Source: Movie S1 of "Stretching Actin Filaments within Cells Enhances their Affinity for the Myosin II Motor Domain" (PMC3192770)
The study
The authors ask whether the motor domain of myosin II (called S1), without the tail that forms filaments, binds equally to all actin filaments in living Dictyostelium discoideum cells or favours some of them. They express S1 fused to GFP, either unmutated or with point mutations, and look at where it goes in the cells.

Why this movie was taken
It shows the unmutated (wild-type) GFP-S1, for comparison with the mutant versions filmed elsewhere. The cells are wild-type Dictyostelium that have been starved; the methods say that cells were starved for 8–10 h in phosphate buffer to make them chemotactic. Grey level is GFP fluorescence, reporting where GFP-S1 is; there is no separate actin marker. Live confocal imaging on a glass-bottomed dish, single panel, with black margins at the right and bottom of the frame. Field width 85 µm; playback is 105 times real speed. No clock or scale bar is printed, and the frame interval is not stated.

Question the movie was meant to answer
Where in the cell is the unmutated myosin II motor domain found, and does its distribution change as the cells move?

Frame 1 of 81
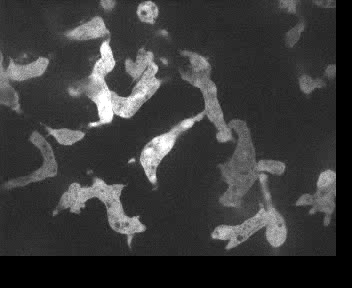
These are starved, chemotactic Dictyostelium amoebae, which crawl by polymerising actin into protrusions at the front while myosin II contracts the cortex at the rear and sides. Full-length myosin II concentrates there largely because its tails assemble into filaments. GFP-S1 has the motor head but no tail, so any enrichment should reflect the head's own choice among actin filaments. In the ATP-rich cytoplasm, the unmutated head is expected to cycle rapidly and spend most of its time detached or weakly bound, so even a real preference may leave only a faint pattern over a large soluble pool.

Many cells are elongated and several touch end to end or side to side, as expected of aggregation-competent cells, while others extend short, pointed projections. GFP-S1 fills the cell bodies and reaches into these projections, with no consistent bright rim along the cortex or at either end. It is excluded from small round compartments, probably vacuoles, and perhaps nuclei in the larger cases. The large brightness differences between cells probably reflect expression level, and the brighter patches within the brightest cells could simply be thicker cytoplasm. Front and rear cannot be assigned from one frame, so whether S1 favours either must wait for movement.

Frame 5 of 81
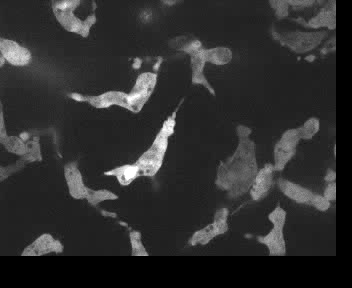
The amoebae are crawling and remodelling their contacts quickly, while most GFP-S1 stays diffuse. The bright central cell first keeps its narrow end against its neighbour, then extends a new projection from the opposite end. The two cells separate as the neighbour withdraws its lower end, and a thin strand remains on the central cell, probably a retraction fibre from the lost adhesion. This end now behaves like a rear and the new projection like a front, probably driven by actin polymerisation at the new front and myosin II contraction behind.

The central cell's rear shows no sustained cortical rim of GFP-S1, so the motor head alone does not visibly reproduce the rear enrichment expected of full-length myosin II. An intense patch does persist in its front half, at the base of the new projection. That could be S1 on local actin, but thicker or vacuole-free cytoplasm would look similar, and the projection's tip is not the brightest part.

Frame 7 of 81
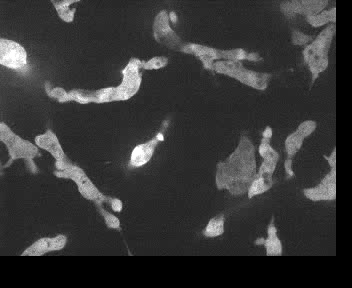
The amoebae keep remaking their protrusions and contacts, and the bright central cell draws in from both ends. It withdraws the projection I called a probable new front and also most of its former rear, shortening from about 26 to 13 µm, then rounds up near the base of the projection with a narrow neck left at the old rear. That front was therefore short-lived at best. Cortical contraction, probably by endogenous myosin II, and loss of adhesion would explain the rounding. Its intense GFP-S1 patch stays in the body after the projection has gone, then merges into a bright, rounded body. This weakens the link to protrusive actin and favours thicker cytoplasm, although a new bright knob on the neck could be either S1 bound at the old rear or a local bulge.

The elongated cell above it lengthens at one end, yet its advancing tip gains no lasting GFP-S1, and the bright band at its bend disperses. Toward the lower left, cells become aligned end to end, consistent with early streaming. The broad, dim cell barely moves and stays nearly uniform. GFP-S1 still shows no consistent preference for front or rear.

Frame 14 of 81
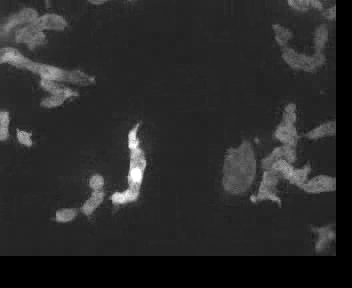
The central amoeba finishes rounding up and then spreads again. It draws in its neck and bright knob, becomes a compact sphere about 5 µm across and sends a new extension toward the lower-left cells, while a brilliant ball stays where the sphere was. The ball soon empties into the elongating body, which then lengthens at both ends. Internal flow, probably driven by cortical contraction, would push cytoplasm into the new extension.

The brightest GFP-S1 thus follows rounded, unspread parts, as expected if they fill more of the optical section; the knob was probably a bulge too. A patch remains mid-body in the re-elongated cell, so local S1 binding is not excluded, but it marks neither end.

The lower-left chain breaks into separate short cells, so my early-streaming reading was premature. On the right, cells crowd and change contacts beside the nearly stationary broad cell without lasting GFP-S1 enrichment at their contacts. In the last two frames most cells, the stationary one included, look dimmer together, which points to focus or display level rather than a change in S1.

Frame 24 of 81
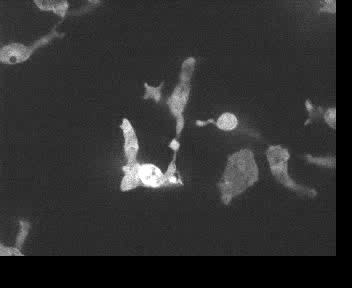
The starved amoebae briefly link into a chain, then pull apart, so aggregation-competent contacts form but are not yet stable. The bright central cell shortens into a thick rod and puts out stubby projections low on its side. Elongated neighbours then meet it from both sides, and the line extends past the broad cell. Starved Dictyostelium are known to make such contacts through adhesion proteins such as csA. GFP-S1 does not visibly accumulate where the cells touch.

As the chain fails, the central cell becomes compact and round, and a cell beyond it stays joined to the group by a thin, beaded strand. This is probably cytoplasm and membrane drawn out by traction against a lingering adhesion. The bead is brighter than the strand, as thicker cytoplasm would be, so it need not mean S1 binding.

The broad cell, nearly immobile until now, pushes out a blunt lower corner, again without clear enrichment. Vacuole-like compartments stand out sharply against diffuse GFP-S1, and no sustained cortical rim or favoured end appears, consistent with a mostly unbound or rapidly exchanging motor head.

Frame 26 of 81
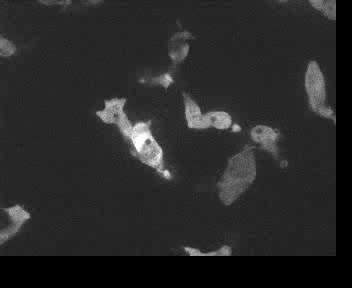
The central amoebae reorganise from a cluster into a file. The left-hand neighbour crawls away and fans out several pointed projections, while its narrow tail stays against the bright central cell. That cell re-elongates from its sphere along the same axis, as expected of head-to-tail following, although two cells do not make a stream. The beaded strand thins and disappears, so that link has been broken or drawn in.

To their right, the round cell's thin process fills with cytoplasm and becomes a broad, bent extension, leaving a small knob at the opposite end. Actin-driven protrusion at the new front, with contraction behind, would explain this.

GFP-S1 does not mark the leading cell's spread front. The central cell does show a faint brighter border around its lower half and a bright knob at its trailing end. This is a first hint of cortical or rear S1, but rounded or overlapping cytoplasm could produce it, and its intense band still lies mid-body, beside a vacuole.

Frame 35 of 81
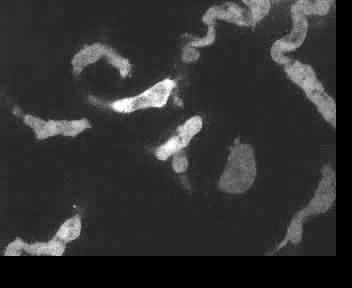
The bright central amoeba abandons the file and repolarises, so the head-to-tail following I suggested did not last. It first lies alongside its left-hand neighbour, then sends a broad extension the other way, toward the upper cells. The old body shrinks into the bend as the extension fills, probably through actin-driven protrusion coupled to cortical contraction by endogenous myosin II.

The intense GFP-S1 patch sits at that contracting bend and stays at the tapered trailing end, while a brighter border now outlines the body. This strengthens the hint of cortical and rear S1 binding, independent of tail-driven filament assembly. Compact, thick cytoplasm could still explain the rear patch, and the border reaches the broad front too, so it is not purely a rear marker.

To the right, cells join into a more lasting end-to-end chain that later kinks, better evidence of early streaming. Its cells remain mostly diffuse, as does the nearly stationary broad cell.

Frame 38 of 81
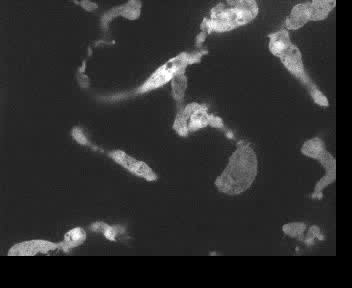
The starved amoebae draw together into a loose network, and the bright central cell loses the rear GFP-S1 patch as it stretches toward the cells above. Its compact rear thins into a long, dim tail, probably by contraction and flow pushing cytoplasm forward. The brightest GFP-S1 appears first at the front shoulder, beside a dim neighbour, then as a mid-body band next to a vacuole. The bright border fades too, which weakens the case I made for cortical and rear S1 binding. The tail is blurred and probably lies out of focus, so weak binding there is not excluded, but the advancing tip is not enriched either.

Below it, a dimmer cell bridges to the paired cells, and a beaded process from that pair reaches the broad cell. GFP-S1 does not consistently accumulate at these contacts. The right-hand chain narrows at its kink, and its lower cell draws in to a thin, knobbed end, so that alignment is also being remodelled.

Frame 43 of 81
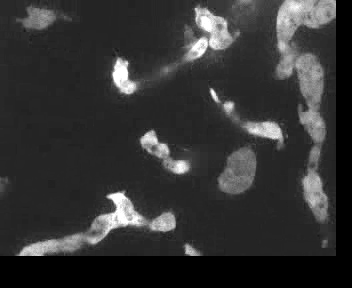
The bright central amoeba stretches between two ends and is drawn into a dumbbell, so the polarity I assigned it does not last. It first shortens its dim tail into a rod. The former tail end then turns and swells toward a thin strand from the upper-left cell, while the waist thins until cytoplasm sits mainly at the ends. Opposing traction at both ends with cortical contraction between would explain this; I cannot tell whether the cell will recoil or tear.

GFP-S1 is now brightest in the swollen former tail, which had been dim, and dim in the waist. This again fits moving cytoplasm better than a fixed rear marker. The cell passing the broad one does have a bright sliver at its thin trailing tip. Bulk thickness explains that less easily, so it is a weak hint of rear binding, seen in one frame.

At the right edge, cells extend into a longer end-to-end file, strengthening the case for early streaming. They and the broad cell remain diffuse.

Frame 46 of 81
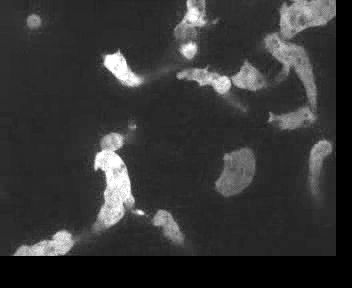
The starved amoebae exchange partners again, and the bright central dumbbell comes close to tearing. Its waist fades to a blurred strand no more than about a fifth as bright as its ends, linking a compact, spiky lobe at the former tail to what becomes a rounded ball below the upper cells. Opposing traction would explain this better than recoil, although part of the strand may lie out of focus.

The bright lower-left cell pushes a broad extension toward the dim pair, which draws toward it until they touch, while the link to its right-hand neighbour thins to a thread. Actin-driven protrusion in one direction and tension on an old adhesion behind would explain this. GFP-S1 fills the extension without a sustained edge at its tip or at the new contact. A small intense bead on the thread could be S1 on stretched or contracting actin, but trapped cytoplasm would also do, and it appears only in this frame.

Near the broad cell, the passing cell appears to reverse: cytoplasm collects at the beaded end and its former body becomes a dim tail. The sliver I called a trailing tip was therefore probably on the coming front, which weakens that hint of rear binding.

The right-hand file branches and breaks, so it was not yet a stable stream. Its cells and the now indented broad cell remain diffuse.

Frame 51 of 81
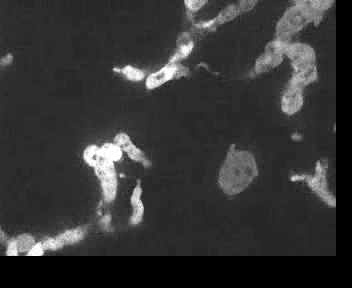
The starved amoebae keep joining and separating without settling into a stream. The strand between the central dumbbell's ends disappears: the former-tail lobe carries on as a separate, bright upper-left cell, and a bright ball remains beside the upper cells. The amoeba has probably torn in two under traction, although the ball may have belonged to a neighbour. The upper-left cell lengthens until it meets a neighbour extending toward it, briefly completing a bridge to the right-hand group. The bridge then thins and breaks on that neighbour's far side, leaving a slender strand. The upper-left cell's contact end stays in place while its far end withdraws to a narrow knob, as expected of a retracting rear, probably driven by endogenous myosin II. That knob is bright for its width, a modest hint of rear S1, but most GFP-S1 stays in the body.

Below, the bead on the stretched thread is gone almost at once, and a slender process reconnects the two cells before they part; the bead is therefore weak evidence for S1 on strained actin. The brightest signal now fills rounded lobes crowded at the bright cell's upper end, favouring thickness or overlap. The broad cell grows a narrow upper projection, still diffuse, without S1 enrichment at its tip.

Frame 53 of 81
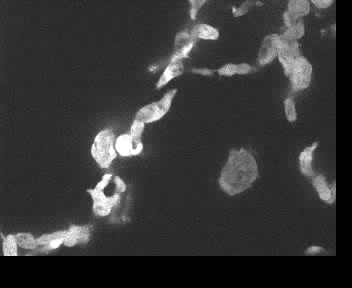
The starved amoebae untangle the bright cluster and rebuild a file toward the upper chain. The left-hand cell pulls free and spreads into a broad oval, while its bright neighbour becomes a compact ball with a curled arm. Above the ball, one dimmer cell becomes a rod and another stretches into a spindle whose pointed end almost meets the tapering cell above. The right-hand bridge also re-forms: a thin strand is followed by narrow, beaded cytoplasm extending from that group. These are probably actin-driven protrusions guided by contact or cAMP, although neither signal is visible.

GFP-S1 does not concentrate at the spindle's advancing tip or along the bridge. It is brightest in the ball, again favouring rounded thickness, and the spread oval shows only a faint, uneven border. The upper-left cell with the bright knob has mostly faded from the focal plane, so its hint of rear binding cannot be followed. Below, arms curve around a dark gap, probably between neighbouring cells rather than an engulfment cup. The broad cell's upper projection shortens and stays diffuse.

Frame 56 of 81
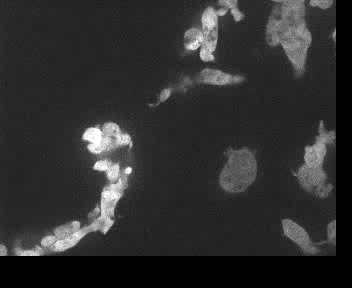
The file connecting the bright cluster to the upper chain breaks, while the cells below gather into a new file. The spindle-shaped cell lengthens toward the upper chain, its rear drawn into two thin strands still joined to the cluster. These links then give way, and what is apparently the same cell moves off toward the right-hand group, trailing a long beaded tail. Traction at its front and endogenous myosin II contraction probably pulled it from adhesions to the cluster. Its front and rear are now unusually clear, yet GFP-S1 stays mainly in the body: the tapered tip is dim, and the tail's bead is no brighter than the body.

Below, the curved arms open into a fork, supporting a gap rather than an engulfment cup, and these cells align with the lower-left file. A small intense bead at its upper end could be a contracting tip with bound S1, but it appears only now. The right-hand bridge has broken again, and that group compacts into a wedge. The broad cell remains diffuse.

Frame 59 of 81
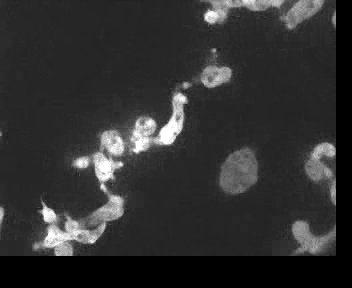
The amoebae rebuild a diagonal file across the gap that opened when the spindle-shaped cell left. That cell first curls its tapered tip toward the upper chain, then loses it and rounds into a two-lobed body, so the clear polarity I described was short-lived. For one frame much of the bright cluster dissolves into haze, probably because its cells lift or turn out of the focal plane, and then it returns. The spindle cell's beaded tail stays in place long enough for a bright cell from the cluster to reach toward it, bend and elongate along the same path. This resembles head-to-tail following, perhaps guided by contact or cAMP. Meanwhile the lower-left file stretches at one junction to a beaded neck, and its cells separate into short, pointed forms.

In the following cell, GFP-S1 is brightest at its broader trailing end, which may be thickness or weak rear binding. The small intense bead was not a one-frame event: a bright knob persists there on a compact, ragged cell, dimming later. S1 on contracted actin is possible, but so is rounded cytoplasm. The broad cell draws in its last upper projection, still diffuse.

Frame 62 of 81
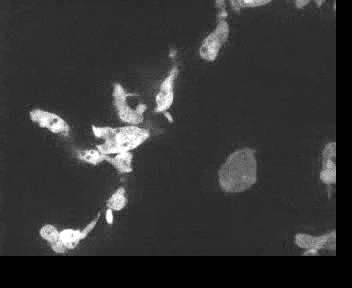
The amoebae close ranks into a continuous file and then pull apart again, so the head-to-tail following I described lasts only briefly. The leading cell moves off toward the upper chain with a tapered front and a small rear knob, while the two-lobed cell ahead stretches and meets that chain through a narrow, beaded link. Behind them, one cell bends into a crescent and a bright neighbour spreads broadly, its ragged end away from the file. Front protrusion and rear contraction probably outpull the cell–cell adhesions.

The spread cell shows fairly even, granular GFP-S1 around small vacuoles, without a sustained rim. The leader's tapered front is dim and its rear knob no brighter than its body. Lower down, however, a compact cell reaching toward the cluster has a small, intense knob at its opposite end for two frames. Bulk thickness explains this poorly, making it a stronger hint of rear S1, although the knob might belong to a neighbour. The broad cell stays diffuse.

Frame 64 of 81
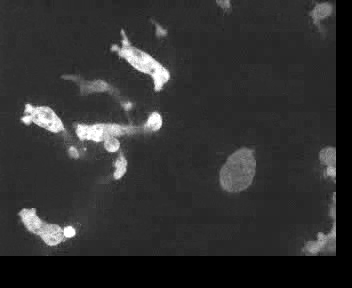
Several clustered amoebae reverse or turn together. The leader abandons its front toward the upper chain, rounds at its former rear and lengthens leftward into branched projections. The crescent cell, the spread cell, the left-hand oval and the lower-left pair also extend to that side. This shared turn may be a response to a new cAMP cue, though contact loss could also release them. Trailing ends thin into dim tails, as expected when myosin II contraction drives cytoplasm forward.

GFP-S1 still does not mark the new fronts: the leader's projections are no brighter than its body. The compact cell's intense knob vanishes as that cell stretches into a bridge, weakening my hint of lasting rear S1. When the bridge breaks, however, an intense ball appears at the pair's trailing side. Another ball persists and enlarges beyond the spread cell's dim tail. Both could hold S1 on contracted actin, but rounded cytoplasm or separate cells could look the same. The broad cell remains diffuse.

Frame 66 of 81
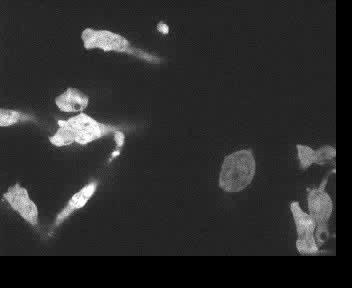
The cluster's leftward turn splits: most cells continue that way, but one lower-left cell goes back toward the cluster. The intense ball I placed on that pair's trailing side appears to open into this cell. A narrow arm grows from the junction with a bright ball just beyond it, then both become a spindle with a dim tail as its partner separates. The ball therefore was probably rounded cytoplasm at a new front, not S1 on a contracting rear.

The upper leader confirms its new polarity, gathering into a broad front while its bright, rod-like rear drains into a dim tail. Forward flow driven by endogenous myosin II would explain this, and its GFP-S1 shows no front or rear bias. The spread cell's tail likewise fades, and the ball beyond it elongates and then disappears, so neither ball gives lasting evidence for rear S1. A bright knob on the thin strand facing the spindle remains ambiguous. The broad cell and the cells entering at the right stay diffuse.

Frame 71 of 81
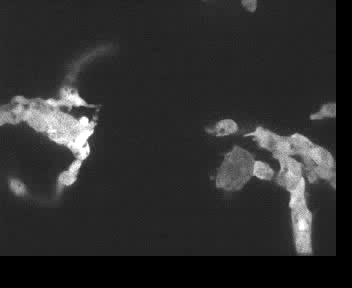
The starved amoebae now gather into two multicellular files, the strongest sign of early streaming so far. On the left, the spindle cell first shortens into a compact, bright body, then joins the spread cell's rear as a column, while the cells ahead close into a file heading away from it. The upper leader bends round toward this file and meets it, trailing a long, curved, dim tail. Convergence from several directions suggests chemotaxis to relayed cAMP, with contacts then holding cells together, though neither is visible here. On the right, cells arrive and link into a branched file, and one touches the broad cell, whose outline becomes angular with small projections.

GFP-S1 is brightest where the column crowds against the cluster, which overlapping or rounded cytoplasm would explain. The ambiguous knob on the strand shortens into a round lobe and is lost in the column, so it gives no lasting evidence for rear S1. The leader's front brightens only as it reaches the file, while its tail is probably out of focus, so this does not establish front binding. The right-hand file and broad cell remain mostly diffuse.

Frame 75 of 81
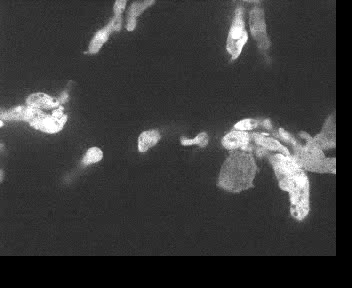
The left-hand gathering loses its column, so only part of the early streaming I described persists. The column's last cells stretch and pull away from the cluster, leaving one cell that shortens to a blunt front with a dim tail. Across the gap, a cell by the right-hand file elongates away from it, then gathers into a compact body as its tail fades, and a small dumbbell-shaped cell appears behind it. The right-hand group instead packs more tightly over the broad cell: its lower file advances, drawing in its free end, while new files enter from above. Relayed cAMP may be drawing cells to this group, though it is not visible.

At the cluster's rear, GFP-S1 fills an intense ball, about 5 µm across, for two frames, which then gives way to lobed cytoplasm. This is probably a rounded cell rather than lasting S1 binding. The upper leader's tail shortens without a bright tip. GFP-S1 in the files is granular around vacuoles, without a consistent front or rear preference, and the broad cell remains diffuse.

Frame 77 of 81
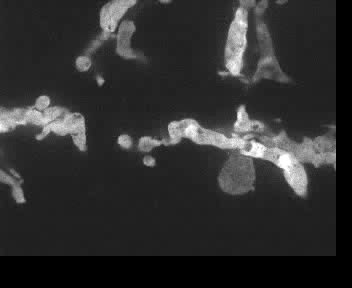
The right-hand group unpacks into a file that crosses above the broad cell into the gap, so it is not simply the gathering point I suggested. A rounded head emerges first, then bends and meets the small cells through a narrow process, while the lower end draws up and tapers. Front protrusion and rear contraction, with contacts holding the cells together, would explain this coordinated advance, perhaps along relayed cAMP. The left-hand cluster also straightens into a file and its end cell turns down, but the gap stays open, dotted with small, rounded cells or cell parts.

GFP-S1 is brightest where file cells meet or overlap and beside a vacuole, not at the file's tapered rear or narrow front process. In the upper-right pair, an intense bead at the bright cell's tip gives way to thin, dimmer projections, so it was not lasting S1 enrichment. Its dim partner spreads a fan-shaped front without a bright edge. The broad cell smooths its outline and stays diffuse.

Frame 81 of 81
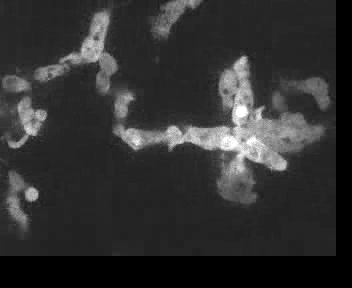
The amoebae converge on a junction beside the broad cell, which revives the gathering-point reading I set aside. The file first tears beside the vacuole, leaving only thin threads. Its left part then advances across the gap and takes in the small cells. Cells from the upper-right pair's side descend as a column and fill the break, giving a star of arms by the last frame. Relayed cAMP and cell–cell adhesion probably drive this, but neither is visible. The upper pair's dim partner turns away instead, and the left-hand cluster breaks up.

A compact, spiky cell is bright all over before the column forms, as rounding would explain. The intense patch in the lower-right cells disperses, while a ball in the column persists for two frames, perhaps an overlapping cell. The broad cell turns ragged, probably overlain by a neighbour. Across the movie, GFP-S1 stays mainly diffuse, without lasting front or rear enrichment, as expected of a mostly detached head; weak or brief binding is not excluded.

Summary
Starved Dictyostelium crawl by pushing out actin-rich fronts and, as known from other work, contracting the rear with full-length myosin II. Tailless GFP-S1 cannot form filaments, so any enrichment should reflect binding by the motor head itself; full-length myosin II reaches the cleavage furrow through filament assembly, even without motor activity (PMC523230). Times are frame numbers because the interval is not stated.

In frames 1–24 the amoebae repeatedly protruded, rounded up and swapped contacts. The bright central cell drew in from both ends (7), became a sphere (9–11), re-elongated (14), rounded again (24) and lengthened (26). In frames 26–56 short files formed and broke, often leaving thin, beaded strands, and the central cell was pulled into a dumbbell (43) and probably torn in two (by 48). Around 62–64 a file came apart and several cells turned the same way. In frames 71–81 multicellular files formed, partly unpacked and converged into a star of arms beside the broad cell. This is probably early aggregation through cAMP relay and adhesion, neither of which was visible. Throughout, GFP-S1 largely followed the cytoplasm. It brightened where cells rounded or overlapped and dimmed in thin tails.

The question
Unmutated GFP-S1 lies throughout the cytoplasm, excluded from vacuole-like compartments, with no lasting preference for front, rear or cell contacts. Frames 1, 51, 64 and 81 show this; the broad cell shows it most plainly until others overlie it. Its pattern changes as cells move, but mostly as cytoplasm is redistributed. Possible rear or border signals (26, 35, 62) faded, and one rear-side ball (64) apparently opened into a new front (66). This fits a head that is mostly detached or rapidly exchanging in ATP.

The paper's movie of the L596S mutant head, at the same field width, shows that a cortical rim could have been resolved. There the brightest edge layer is typically 1.3 times the interior, and 77% of outlines exceed 1.1. Here it is typically 0.8 times, and 1% exceed 1.1. The shapes differ between the movies, so the ratio is a guide rather than a measure of binding. The movie therefore answers the question for strong or lasting enrichment, but without actin or volume markers it cannot exclude weak or brief binding.

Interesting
1. The broad, dim cell stays almost in place, its centre keeping within about 3 µm where it can be followed between frames 17 and 70, while its neighbours crawl. It changes only its outline until others crowd over it (81). It may be developmentally delayed, unusually adherent or unhealthy. I am confident of its immobility, not the cause. Viability dye, a nuclear stain and a cAMP-receptor or csA reporter would help separate these.

2. Several cells turn the same way around frame 64, and files form and break before the final convergence. A cAMP wave could coordinate the turn, or broken contacts could release it. I have moderate confidence in the turn, low in its cause. A cAMP FRET sensor, adhesion mutants and a micropipette source would test this.

3. Small intense beads or knobs appear briefly on stretched threads and cell ends (46, 51, 62). Brief S1 binding to strained or contracting actin is possible, but trapped or rounded cytoplasm is at least as likely. My confidence in binding is low. Faster z-stacks of GFP-S1 relative to a soluble red protein, with an actin marker and myosin II-null cells, would distinguish them.

